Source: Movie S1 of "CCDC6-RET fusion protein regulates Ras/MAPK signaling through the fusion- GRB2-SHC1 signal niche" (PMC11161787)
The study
CCDC6-RET is a cancer fusion protein joining the first 101 amino acids of CCDC6 to the kinase domain of RET. The authors express CCDC6, pieces of it and the fusion in cultured cells and as purified proteins, and test whether they form condensates, how those condensates behave, and whether this matters for signalling.

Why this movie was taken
It is part of the basic description of CCDC6 itself, before the RET fusion is studied. Live human HEK293T cells express full-length CCDC6 tagged with EGFP; green shows where the tagged protein is, and brighter green means more of it. The paper calls the bright green spots condensates or droplets. A companion movie shows CCDC6 lacking its first 101 amino acids (Δ101aa) for comparison. There is a single panel with no printed clock; frame interval and total duration are not given in the text available. Scale bar 10 µm. The last frame is black apart from the scale bar; the paper does not explain this.

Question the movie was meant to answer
How do the bright spots of full-length CCDC6 behave over time in living cells, in position, shape, size and number?

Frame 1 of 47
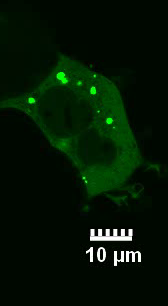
CCDC6 is a coiled-coil protein, and in RET fusions its first 101 residues are known to bring kinase domains together. A protein that binds itself at several sites can separate into a dense phase surrounded by a dilute pool, with molecules exchanging between the two. This movie tests whether full-length CCDC6-EGFP does that in living HEK293T cells: liquid droplets should drift, round up and fuse on contact, whereas solid aggregates should stick and keep irregular outlines.

At the start, CCDC6 already occupies both states. A dim pool fills the cytoplasm, while several much brighter bodies, from under 0.5 to about 2 µm across, sit in it, mostly beside the nuclei. The two large regions with little CCDC6 are probably nuclei, of one binucleate cell or two closely apposed cells, so the tagged protein is largely cytoplasmic here, although endogenous CCDC6 has also been reported in nuclei.

Some bodies are nearly round, as surface tension would make them. The largest touches a smaller neighbour, giving a lobed outline: this could be a fusion under way, two adhering bodies, or an overlap in projection. One frame cannot separate these, nor exclude overexpression aggregates or protein gathered on vesicles. Whether the pair rounds into one will be informative.

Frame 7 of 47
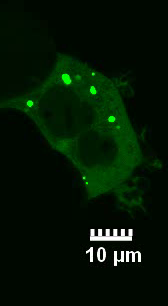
CCDC6's dense bodies are mobile, and the largest pair may now be coalescing. The two partners first separated to leave a narrow gap, so the lobed outline in the first frame was not a committed fusion. They then came back together, stayed joined at a narrow neck, and between frames 5 and 6 became one elongated body that is still oval. A liquid bridge widening under surface tension would do this, but stacking in projection could too; rounding into a sphere that stays whole would favour fusion. The body beyond them also keeps an uneven, elongated outline, which suggests slow relaxation or two adhering bodies.

The small bodies are less constant. One beside the nuclei fades from view, while another near the large pair dims and brightens repeatedly, so movement through the focal plane is likelier than repeated dissolving. Their count is therefore unreliable. The larger bodies shift only a micrometre or so, probably jostled or confined by cytoskeleton and organelles. The ruffling cell margin shows the cell is active.

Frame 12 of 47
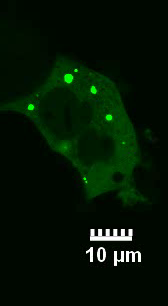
CCDC6's largest dense body has now rounded up, strengthening the case that it formed by liquid fusion. It first holds its shape, staying about 1.5 times as long as wide through frame 10, then relaxes within two frames to a near-circle about 2 µm across by frame 12. The body widens as it shortens and its outlined area hardly changes. Surface tension pulling one continuous fluid toward its smallest surface would do this. An elongated body merely turning end-on should look smaller without widening, so relaxation is likelier, although the pause before it means the fluid is not freely relaxing or that something held it.

The neighbouring pear-shaped body barely relaxes. If it were equally fluid, its smaller size should make it round faster, so it may be two adhering droplets, a stiffer condensate or one held out of shape by surrounding structures.

Proximity alone does not cause fusion: the two tiny bodies at the lower margin draw together but remain distinct, and a small droplet comes into focus beside the largest one and skirts it without merging.

A round, CCDC6-free vacuole appears beneath the ruffles as they shrink back, probably a macropinosome of engulfed fluid.

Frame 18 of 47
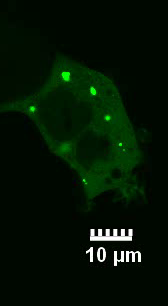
CCDC6's largest dense body apparently captures the small droplet that had been skirting it, so the earlier non-merging was probably only a delay. The droplet draws close in frame 13 but is still separate, becomes a bump by frame 14, and is no longer distinct in the oval body of frames 15 and 16. Fast liquid merging would look like this. The body does not grow, however: its bright area falls by more than a third by frame 16 and then recovers, so both it and the droplet may be shifting through the focal plane, and added CCDC6 cannot be confirmed.

The body does not hold a round shape. It is slightly elongated again at frame 13, before the droplet touches, and by frames 17 and 18 it is lobed and notched. Incomplete mixing, a rotating cluster of adhering droplets or another droplet arriving from above or below could explain this. The relapse weakens my earlier case for complete liquid fusion.

Elsewhere, two tiny bodies beside the second nucleus appear as two, then one, then two again, so an apparent merger need not be fusion. The pair at the lower margin stays distinct, and the pear-shaped body stays elongated. A second small vacuole appears near the ruffles, consistent with continuing macropinocytosis.

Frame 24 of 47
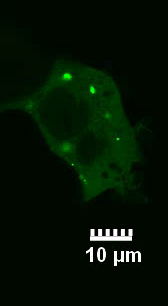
CCDC6's dense bodies probably move out of the focal plane rather than dissolve. The bodies at the base of the long process and beside the nuclei dim and become diffuse, and the first brightens again at frame 20 before fading. Dissolution should leave a sharp, shrinking droplet. The body beside the nuclei fades gradually and has not returned, so partial dissolution there remains possible.

The dilute CCDC6 pool is also losing signal, about 30% since the first frame, and the nuclear signal falls by a similar fraction. That suggests photobleaching of the whole cell and not CCDC6 shifting between pool and bodies. The pear-shaped body still looks bright, but it was too bright at the start to reveal a modest loss. Bleaching alone would not make the other bodies blur while this one stays sharp.

The largest body never regains a stable sphere. Its outline changes from lobed to elongated to pointed between frames 18 and 21, then a smaller bright part remains with a dim shoulder. This fits an uneven cluster turning or shifting in depth, although continued remodelling is possible.

Beside the second nucleus, the tiny partner moves away at frame 19 before vanishing, so its loss is not fusion. Another tiny spot appears along the lower margin and persists, either newly in focus or newly formed. Additional small vacuoles gather near the waning ruffles, consistent with ongoing macropinocytosis.

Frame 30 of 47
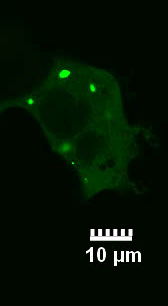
CCDC6's dense body at the base of the long process had not dissolved: after staying dim and diffuse through frame 29, with a brief flicker at frame 28, it is compact and bright again at frame 30 in nearly the same place. Return to the focal plane explains this better than rapid re-condensation, supporting the earlier reading. The body beside the nuclei shows no such return; it fades further into a broad haze, which fits slow movement out of focus but cannot exclude dissolution.

The largest body behaves like the first. Its dim shoulder becomes a bright lobe at frame 28, so that material was probably out of focus, and the apparent growth need not mean new CCDC6 was recruited. The notched outline then becomes a smoother oval about 2.6 µm long by frame 30, through either liquid relaxation or turning of a cluster. The pear-shaped body remains elongated, still suggesting stiffness, adhesion or confinement.

The tiny spot beside the second nucleus fades from view. Along the lower margin, a bright spot present at frames 25 to 27 is gone at frame 28, when another lies about 3 µm farther along; this could be one body moving fast or two passing through focus. The lower ruffles thin to a few strands while a new ruffle extends from the margin beside the second nucleus.

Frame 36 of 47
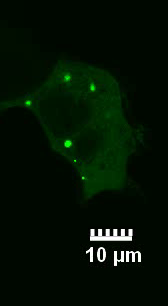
CCDC6's dense body between the nuclei had persisted out of focus rather than dissolving. That place has held a diffuse cloud in every frame so far; it sharpens at frame 35 and is a bright, nearly round body about 1.8 µm across by frame 36, within a micrometre of the cloud. Rapid condensation in place is possible but less likely. Its roundness fits a liquid-like droplet, though shape alone does not prove fluidity.

The largest body becomes angular, shrinks briefly at frame 34, is large and notched again at frame 35, and at frame 36 only a small, dim part remains. Its centre also jumps by 1 to 2 µm per frame from frame 33 on, while the pear-shaped body barely moves. A cluster turning, or different parts passing through focus, would do this. The body between the nuclei was already sharp at frame 35 while this one was still large, which argues against CCDC6 passing from one to the other. The renewed irregularity makes the smooth oval at frame 30 more likely a turned cluster than lasting relaxation.

The body at the process base shows only a bright arc at frame 31, then dims and returns slightly farther out. The pear-shaped body stays elongated and in focus, so these bodies probably move in depth independently rather than the whole focus drifting. The vacuoles near the ruffles dwindle to one faint remnant.

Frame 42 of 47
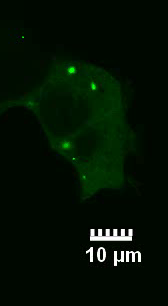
CCDC6's largest dense body had not been wholly lost: a compact, nearly round body regains brightness there over frames 37 to 39. Its bright area is only about half that of the lobed body at frame 35, so it may be one part of a cluster whose remainder has separated or lies out of focus. From frame 39 it moves about 1.6 µm toward the nearby cell margin, more than 1 µm of it at frame 42. The pear-shaped body barely shifts, so this is local movement, probably transport or jostling, and not displacement of the whole cell. A brief notch at frame 41 keeps its internal continuity uncertain.

The body at the process base shows a bright arc around a dimmer, off-centre patch at frames 37 and 38, much as it did at frame 31, then looks filled. It could be a hollow condensate, protein coating a vesicle or several droplets clustered together; the body is only a few resolvable widths across and the rim is open on one side, so a signal artefact is possible too. It fades abruptly at frame 42. The body between the nuclei stays round for six frames, as a droplet would, before it also dims and blurs, probably by leaving focus.

Faint specks beside and below the second nucleus come and go over frames 38 to 40, too briefly to count as new condensates. The ruffles subside again.

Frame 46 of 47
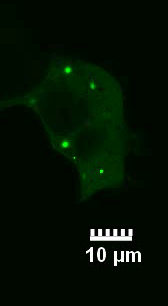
CCDC6's dense bodies persist to the end of the usable record while continuing to move locally. The body between the nuclei, blurred at frame 42, sharpens again and is bright and nearly round from frame 44 onward, supporting movement in depth over dissolution. The compact remnant of the largest body dims at frame 44, looks broader and brighter at frame 45, then becomes a smaller round spot. Since it reverses so quickly, this is better explained by motion in depth than by CCDC6 leaving and rejoining it. It stays smaller than the lobed body it came from, so its compact outline is compatible with a droplet but does not settle whether the earlier merger was complete.

A compact spot about 1 µm across appears in the cytoplasm below the second nucleus at frame 43, dims, then brightens and drifts about 1 µm. The lower-margin spots remain visible separately, so it is neither of them relocated; the faint speck seen about 2 µm away at frames 38 to 40 could be the same body. Entry into focus is therefore likelier than new condensation, which cannot be excluded. The pear-shaped body dims but stays elongated, so not every CCDC6 body behaves as a freely relaxing liquid droplet. The body at the process base remains a dim blur.

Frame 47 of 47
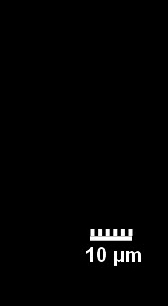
The cell gives no readable signal in this frame, so it says nothing about CCDC6's final state. Dissolving condensates would release CCDC6-EGFP into the cytoplasm and brighten the dilute pool, but here the dense bodies, that pool and the faint background all go black in a single step. This is almost certainly a blank frame at the end of the recording, not dissolution, bleaching or cell death.

Up to frame 46, full-length CCDC6 kept its dense bodies alongside a dilute cytoplasmic pool, which lost nearly half its signal, probably to gradual bleaching. The bodies moved locally and changed outline, and one probably coalesced with neighbours, although its later lobing and smaller remnant leave complete fusion unproven. The pear-shaped body never rounded, so stiffness, adhesion or confinement remain possible. Changes in number mostly reflect bodies probably crossing the focal plane; the body beside the nuclei faded over some twenty frames and never came back, so its loss could be real. Liquid-like behaviour is therefore plausible for some bodies but not established; imaging through depth and photobleaching recovery would test fusion and molecular exchange directly.

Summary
Full-length CCDC6-EGFP occupies two states in this HEK293T cell: a dilute cytoplasmic pool and dense bodies up to just under 3 µm long, mostly near two nucleus-like regions. CCDC6 is a coiled-coil protein that dimerizes (PMC7016757), so self-association probably concentrates it. The movie cannot distinguish liquid droplets from clusters or vesicle coats. No clock is given, so times are frame numbers.

The largest body and its neighbour separated, rejoined and became one oval by frame 6, which held its shape to frame 10, then was nearly round by frame 12. It apparently captured a small droplet over frames 13 to 16, but was lobed again at 17 and 18. It was oval at frame 30, notched at 35, and from frame 36 only a smaller remnant was in focus, compact by 39; this moved about 1.6 µm toward the margin by 42. The pear-shaped body never rounded. Bodies at the process base and between the nuclei were blurred for a time and sharpened in nearly the same places, suggesting motion in depth. Frame 47 is blank and uninformative.

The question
The movie answers this partly. Position is clearest: most bodies jostle locally, while the largest makes jumps of 1 to 2 µm at frames 33 to 36 and shifts toward the margin by 42. Shape varies: the largest body rounds (frames 10 to 12) but becomes lobed again (17 to 18), while the pear-shaped one stays elongated. Apparent size changes are confounded by depth, although the merger at frames 5 to 6 probably enlarged one body. Fewer bodies are in focus at frame 42 than at frame 1, but several reappear (frames 30, 35 to 39, 44), so true number is unknown. One body beside the nuclei faded gradually from about frame 13, is only a faint blur at frame 30 and is not evident at 42; its dissolution cannot be excluded. Complete fusion and fluidity remain unproven.

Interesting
1. CCDC6 bodies differ within one cell: the pear-shaped body stays elongated, and the tiny lower-margin pair approached without merging by frame 12. This could mean stiffness, surface barriers or tethering. In the companion movie the largest Δ101aa droplet stays nearly round throughout, so the lobed outlines here may reflect full-length CCDC6 or simply this cell. I am confident of the difference within this cell, not its cause. Test: photobleach parts of individual bodies, with imaging through depth and labelled cytoskeleton, in many cells of both constructs.

2. CCDC6 at the process base shows a bright arc around a dimmer patch at frames 31, 37 and 38. This could be a hollow condensate, a vesicle coat or clustered droplets. My confidence is low, since the arc is open on one side and close to the resolution limit. Test: super-resolution imaging with membrane markers, or correlative electron microscopy.

3. The dilute CCDC6 pool dims steadily, losing nearly half its signal by frame 46 while dense bodies persist. The nuclear signal and a faint neighbouring cell fall by similar fractions, so bleaching is likeliest; transfer of CCDC6 into the bodies would not dim the neighbour, and very bright bodies can hide the same loss. Focus or thickness changes may contribute. I am confident of the dimming and fairly sure of its cause. Test: unsaturated volume imaging at varied light doses, with an inert fluorescent control.

